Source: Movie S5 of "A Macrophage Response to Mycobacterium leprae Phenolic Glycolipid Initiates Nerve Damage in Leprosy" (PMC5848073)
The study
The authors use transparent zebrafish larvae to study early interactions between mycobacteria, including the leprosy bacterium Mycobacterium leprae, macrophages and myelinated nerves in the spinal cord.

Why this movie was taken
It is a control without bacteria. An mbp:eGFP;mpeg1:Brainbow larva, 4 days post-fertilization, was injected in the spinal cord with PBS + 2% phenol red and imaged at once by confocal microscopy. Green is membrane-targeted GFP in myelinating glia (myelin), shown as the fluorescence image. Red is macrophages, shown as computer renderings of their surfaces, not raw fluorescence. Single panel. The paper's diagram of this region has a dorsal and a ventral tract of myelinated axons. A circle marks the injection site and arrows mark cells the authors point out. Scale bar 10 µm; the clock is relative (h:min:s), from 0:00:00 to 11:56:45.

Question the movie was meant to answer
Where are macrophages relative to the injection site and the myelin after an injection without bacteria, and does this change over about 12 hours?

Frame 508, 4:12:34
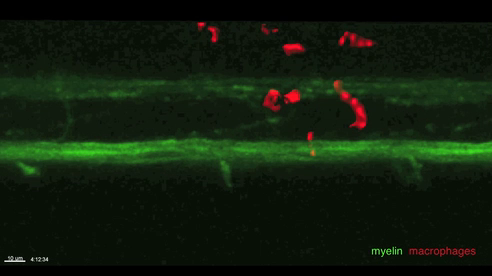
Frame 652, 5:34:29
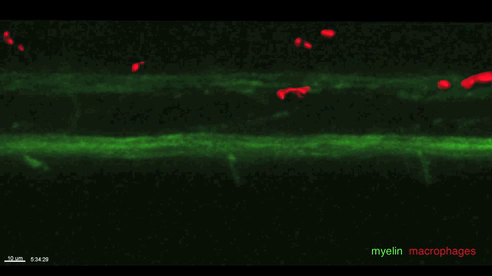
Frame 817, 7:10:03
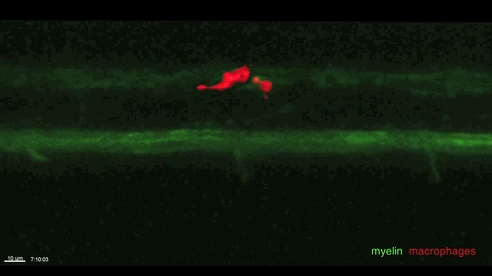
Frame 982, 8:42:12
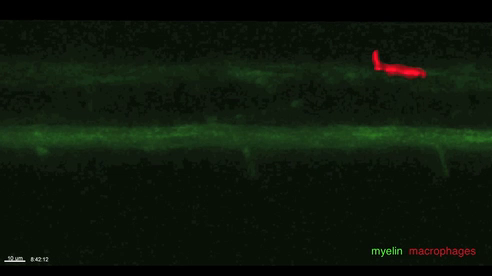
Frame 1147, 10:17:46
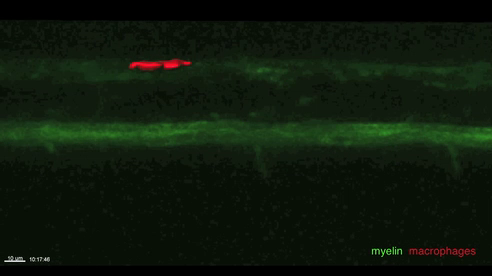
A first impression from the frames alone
A macrophage passes the old wound, reverses and retraces the same myelinated tract. One elongated macrophage slides about 125 µm along the dorsal tract past the wound (6:25-6:59), turns, passes the wound again at about 7:17 and leaves on the side from which it came. Other cells travel the tract in both directions (3:38-4:02, 8:42-8:56, 10:00-10:48). Confinement to one line with reversible direction looks more like contact guidance or a patrol beat than chemotaxis to damage. The guide could be myelin, axons, the cord surface or an adjacent vessel or meningeal space.

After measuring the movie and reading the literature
Macrophage shuttles past an old spinal cord wound
In one larval zebrafish injected with salt solution, one immune cell ran along the upper nerve tract past the level of an hours-old injection, turned and ran back, which fits known up-and-down patrolling of the spinal cord and does not show that myelin guides it.

What guides this cell cannot be tested here: there is no 3D view, no cord-surface, vessel or axon marker, and no larva without dorsal myelin.

The observation itself holds for one cell in one larva. From 6:25 an elongated macrophage travels about 137 µm leftwards at the level of the dorsal myelinated tract, turns about 55 µm beyond the old injection level and leaves on the right by about 7:31. Its outline overlaps itself through the turn and no other large cell is near, so one cell is very likely. Drift is about 3 µm. Three other runs in this larva go one way only. No clear out-and-back trip appears in the five other movies opened, although some are short or crowded.

'Retraces' needs softening. At the wound level the two passes are about 8 µm apart, on opposite edges of the tract, though mostly within 5 µm elsewhere. The circled wound lies about 12 µm ventral, so the cell passes its level.

The interpretation is partly supported. The cell passes the wound outward without stopping, and other cells use the band in each direction. In one of two uninjected larvae a similar cell runs along the dorsal tract; the other shows none. A run therefore needs no wound, but a reversal without a wound was not seen. On return the cell slowed to about 1.4 µm/min near the wound level, which leaves some room for local attraction.

Confinement is real in projection: 33 of 34 late elongated objects lie in the tract band, but these are repeated views of few cells. Myelin is not singled out. Green signal overlays the moving cell no more than cells off the tract, while an apparently embedded fragment and cells in S4 show more. That hints at a superficial position. The hint is weak: the difference shrank under a stricter mask, the tract is dim and the cells are renderings. A vessel inside the cord is unlikely at 4 days.

The source paper already reports macrophages patrolling axons in uninjected larvae and crawling along them after PBS, and Figure 5C shows a run past an injection site in an infected larva. Figure S4 shows only fixed-time lesions. The nearest other work found about 30% of labelled cells in the uninjured zebrafish cord patrolling up and down. The behaviour is known; what is added is one well-followed reversal beside labelled myelin. Whether such cells touch the myelin needs the original z-stacks.

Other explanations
These overlap: (a)-(c) concern the guide, (d)-(g) the reversal.
(a) Contact guidance by myelin or axons: about 35%. For: runs stay within 13 px of the tract. Against: 8 µm lane change; little myelin overlay. Every longitudinal structure is aligned in projection.
(b) Cord surface, perineural or meningeal space: about 35%. For: object green/red 0.077-0.107 (n=20 objects of one cell, none above 0.15), near the late dorsal-outside baseline 0.08; the other runs have 0/7 and 1/16 objects above 0.15. Positive controls: a fragment in the same tract 0.22-0.29, and S4 cells in the tract 0.20-0.39 against 0.136 outside. Against: with a stricter core mask the fragment falls to 0.09-0.13 median versus 0.07 for the cell (upper tail 0.18-0.37 versus 0.12); late in-tract objects (0.093) are slightly above baseline; late dorsal tract is dim; an early in-tract window (154-184, mixed cells) has 4 of 8 above 0.15. A weak clue.
(c) Vessel: about 10%; vessels enter the cord only from about 12 dpf, surface vessels not excluded.
(d) Chemotaxis to residual damage and return: about 15%. For: slowing on return. Against: overshoot of about 55 µm, and a run in S3.
(e) Two cells swapping at the turn: about 7%.
(f) Drift, splice or display: below 2% for the movement.
(g) Following its own footprint (in vitro): below 5%, untested; lane shift against.

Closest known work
PMC4553390 (opened), nearest: uninjured zebrafish cord; about 30% of mpeg1 cells patrol up and down, average 1.5 µm/min, up to 241 µm in under 2 h. Same: lengthwise, up and down, no trigger. Differs: 3 dpf, no myelin label, no return past an old wound. What is left as new: one fully imaged reversal with a myelin reference, past an injection level; an example, not a new behaviour. PMC5848073 (source, opened): axon patrolling, no reversal found. PMC9285731 (opened): lateral-line macrophages stay, patrol with frequent turns, or flash across injured sites; peripheral nerve. PMC8257581 (opened): MDCK cells on 1D lines reverse at footprint edges; in vitro. PMC10409570 (opened): timing of cord vessels. PMC12264731 (abstract only): confinement makes macrophages persistent, in vitro.

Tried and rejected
Drift, repeated frames and cell swap do not readily explain the V. A search for reversals in five kymographs gave one clear V, the focal cell; S4 was checked by detection in the band. Exact retracing rejected at the wound level. Pausing at the wound: none outward, slowing on return. Depth by overlay: my first object-level contrast (0.09 versus 0.22-0.29) shrank under a core mask (0.07 versus 0.09-0.13 median), so the superficial reading was lowered from 45% to 35%. Correction: panel titles in a check label other7 as 'S8'; it is mmc8, which by file order is S7 (M. marinum).

